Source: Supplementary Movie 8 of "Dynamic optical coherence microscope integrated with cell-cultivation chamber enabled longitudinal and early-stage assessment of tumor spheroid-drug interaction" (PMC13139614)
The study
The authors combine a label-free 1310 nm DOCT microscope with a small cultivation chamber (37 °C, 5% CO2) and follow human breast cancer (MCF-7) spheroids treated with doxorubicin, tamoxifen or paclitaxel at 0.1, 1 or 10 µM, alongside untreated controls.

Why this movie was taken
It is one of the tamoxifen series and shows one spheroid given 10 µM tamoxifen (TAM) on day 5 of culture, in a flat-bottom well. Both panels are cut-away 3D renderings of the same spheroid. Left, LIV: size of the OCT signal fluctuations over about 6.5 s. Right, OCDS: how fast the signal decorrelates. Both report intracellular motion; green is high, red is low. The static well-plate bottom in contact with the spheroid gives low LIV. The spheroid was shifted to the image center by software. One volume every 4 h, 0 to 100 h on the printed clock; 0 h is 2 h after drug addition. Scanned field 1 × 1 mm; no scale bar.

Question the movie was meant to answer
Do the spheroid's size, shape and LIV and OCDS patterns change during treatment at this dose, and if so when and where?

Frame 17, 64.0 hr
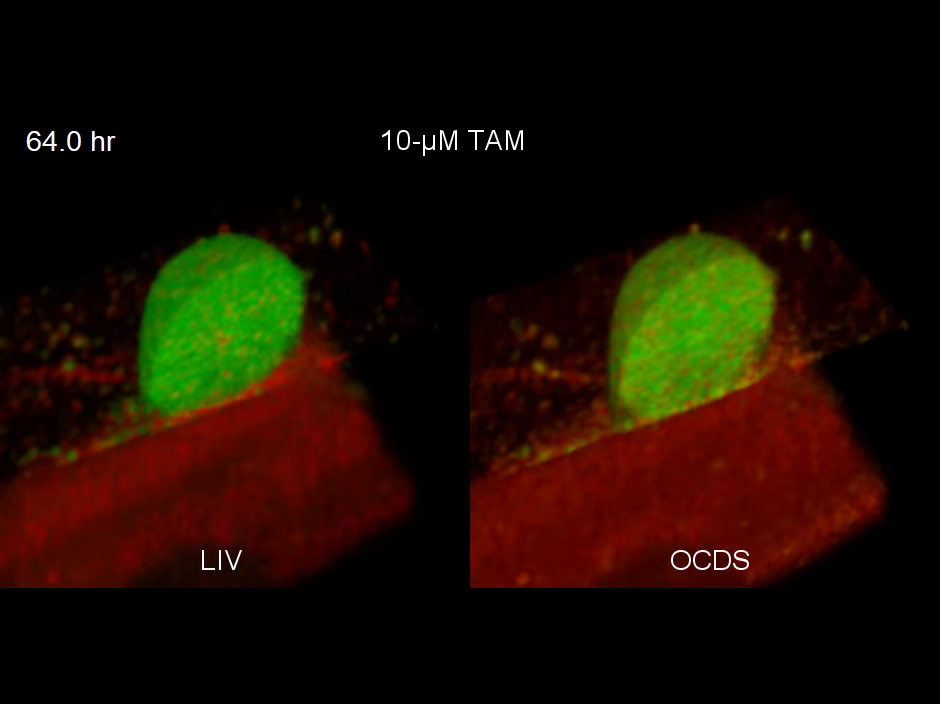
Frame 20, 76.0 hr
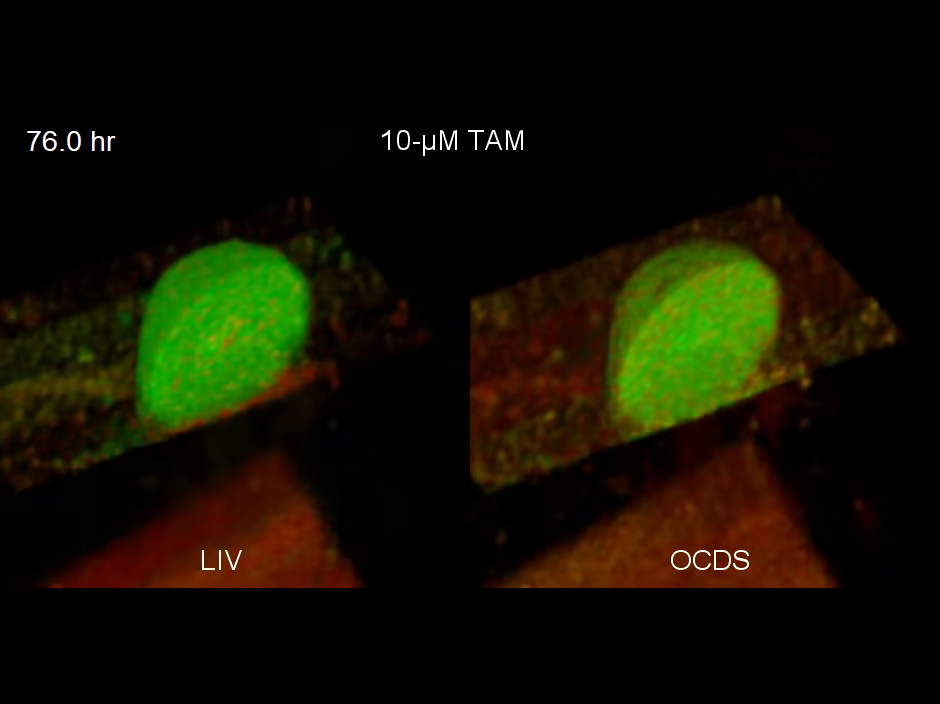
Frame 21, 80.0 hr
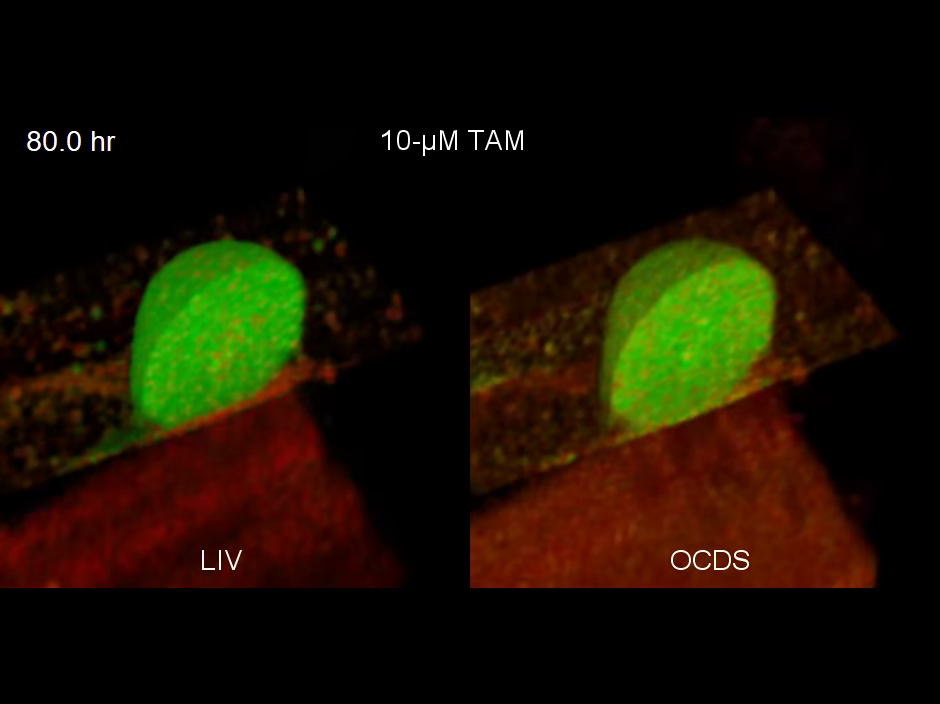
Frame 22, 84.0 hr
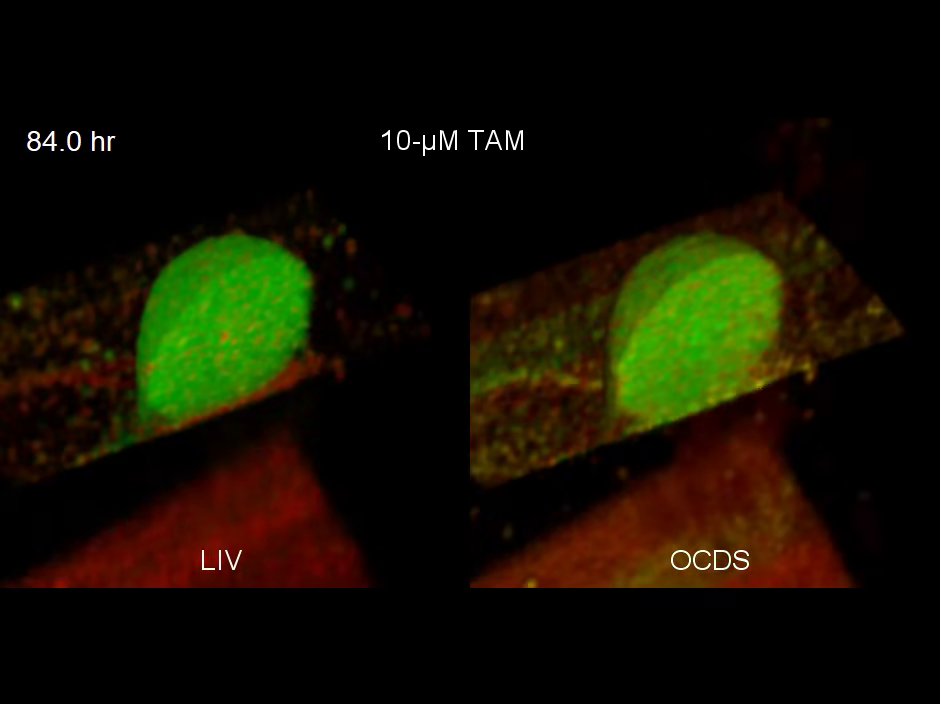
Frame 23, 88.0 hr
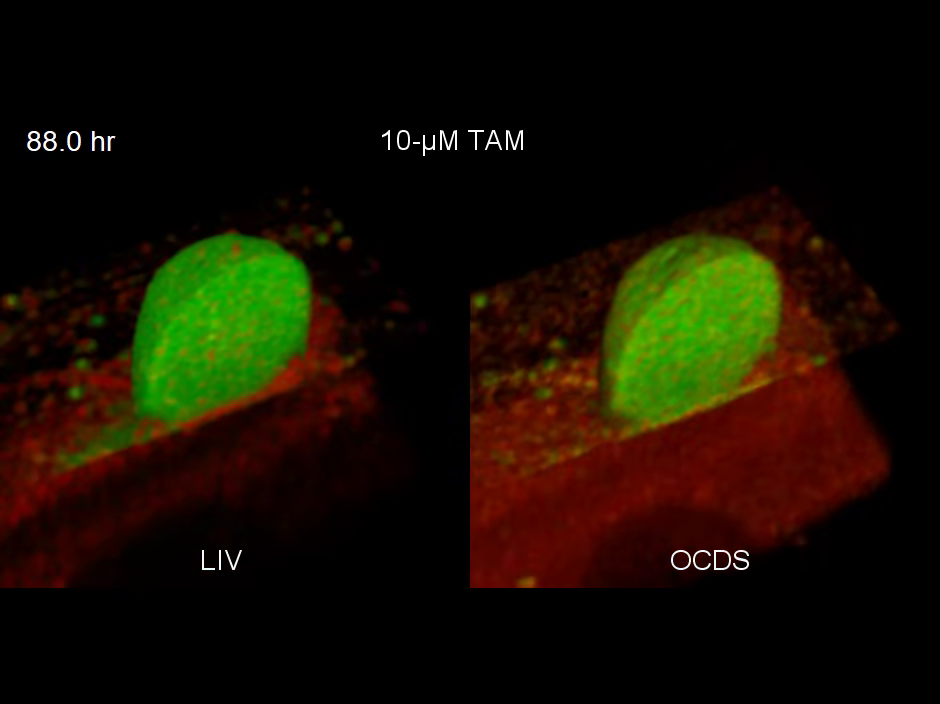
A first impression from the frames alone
LIV and OCDS part ways in the centre: low-LIV specks gather where OCDS is high. Seen: low-LIV specks concentrate near the middle at 64 h and repeatedly from 72 h (about 10% of the central area against 1% further out at 76 h), while OCDS there is high and lacks low specks. Established: loss of energy supply or death would be expected to lower both signals. Inference: the cells may be making smaller but faster movements, or a static scattering component may have been added that lowers fluctuation size while the moving part decorrelates quickly. This could be a motion state distinct from both healthy and necrotic tissue, and an early stage before core failure is also possible.

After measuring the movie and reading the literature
Core signal dims in size before speed
In the middle of one tamoxifen-treated tumour spheroid the motion signal becomes weaker late in the movie while its speed reading stays high, and because an untreated spheroid also loses signal size before speed as its core forms, this looks more like a delayed ordinary core change than a new state, although its cause was not tested.

A spheroid short of oxygen and nutrients is expected to lose motion first in its middle. In this 10 uM tamoxifen spheroid the first reader saw an odd version: the middle loses fluctuation size (LIV) but not fluctuation speed (OCDS). Neither cause nor cell death can be tested here: there is no stain and no raw signal.

The observation holds. In 8 of 8 frames from 72 h, about 9-17% of the central cut face is low-LIV against 2-4% of the ring. Almost no off-centre patch is as low, and at equal depth the centre is below both sides in 8 of 8 frames. Central OCDS is high (0.70 vs 0.65 at 76 h) with essentially no low pixels. The onset is less clean than described: weaker dips occur at 4 h, 12 h and 36-52 h, and the OCDS hump is there from 16 h. The specks have the same OCDS as their neighbours (z = -0.29), so I find no population of small-amplitude fast voxels; two radial trends overlap.

Other movies make it less special. In 2 of 2 spheroids where both drops could be timed (control and presumed 0.1 uM), central LIV fell first and OCDS roughly 25-40 h later, giving the usual core. The 1 uM spheroid shows a weaker dip with an OCDS hump to 100 h. In this spheroid the hump is gone at 100 h and the paper's own section shows a small low-OCDS spot in its centre; a second 10 uM spheroid hints at the same. The simplest reading, inferred, is a delayed early core, about 65%.

Several things count against it. Central OCDS is far higher than in control. In control OCDS at this stage is not lowered rather than clearly raised. Matching by face size is mixed: control has more low-LIV area but weaker inner contrast. And the authors describe the reverse order in their Study-2 tamoxifen spheroid. A tamoxifen-linked motion state therefore stays open.

The paper says tamoxifen images did not change noticeably but plots the raised OCDS for four spheroids (Fig. 6 d-II). Nearest earlier work already shows and explains LIV-OCDS disagreement at the core, with opposite sign, and links joint low cores to dead cells. Only the order in time is left as new.

Limits: colour renderings, one spheroid per condition, two movie labels inferred. Radial LIV and OCDS profiles from all replicates, with stains between the two drops, would settle it.

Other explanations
(a) A tamoxifen-linked motion state, smaller but faster movement or added static scatterers (about 18%). For: OCDS is absolutely raised at 10 uM only, and a sustained central hump is clear only in the 10 and 1 uM movies (2 of 2). Against: dip without OCDS loss also occurs untreated; specks carry no OCDS signature.
(b) Metric property without a distinct biological state (about 12%): OCDSl is a slope over 205-1229 ms sensitive to a limited speed range, and LIV mixes amplitude with static fraction. For: source Methods and PMC10505213. Against: does not by itself explain the central place or timing. Untestable without raw time series.
(c) Depth, attenuation or rendering artefact (about 5%). Against: same-depth test 8 of 8; panels registered. For: specks are slightly dimmer, and hue in a rendered movie cannot be fully separated from brightness.

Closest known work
Nearest: PMC10505213 (opened, passages): untreated MCF-7 and HT-29 cores have low OCDSl, but LIV low in MCF-7 and high in HT-29; fast early decorrelation at the core; authors say LIV and OCDSl are complementary and suggest onset time of death explains the difference. Same: the two measures part ways at the core. Differs: opposite sign, separate spheroids, no time course.
PMC10858208 (opened, passages): MCF-7 with TAM at 1, 3 and 6 days; control low LIV and OCDSl core matches dead cells; 10 uM TAM lowers both. Same cells and drug; different outcome, three time points.
PMC8606131 (opened, passages): low-LIV core enlarging with time, OCDSl with a similar tendency, dead-cell stain at the core; no LIV-first order in the passages read.
PMC13139614 (source). Left as new: only the time order within a spheroid, LIV dip with OCDS not yet lowered, in 2 of 2 spheroids where it could be timed.

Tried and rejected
Specks as a separate high-OCDS population: not supported, z = -0.29. Positive check: the same test gives z -1.43 in control and -1.22 in presumed 0.1 uM TAM, where a joint low core exists, so it moves in the expected direction but weakly, and its power is limited. Depth as cause: rejected. Panel misregistration: rejected. Size-matching as proof of delay: mixed, the two measures disagree. MOESM1 frames 21-25 not used: centre and ring values swap abruptly while a core is visible at 100 h, suggesting segmentation failure. Another movie folder in the sandbox (other6) could not be viewed and was not used.

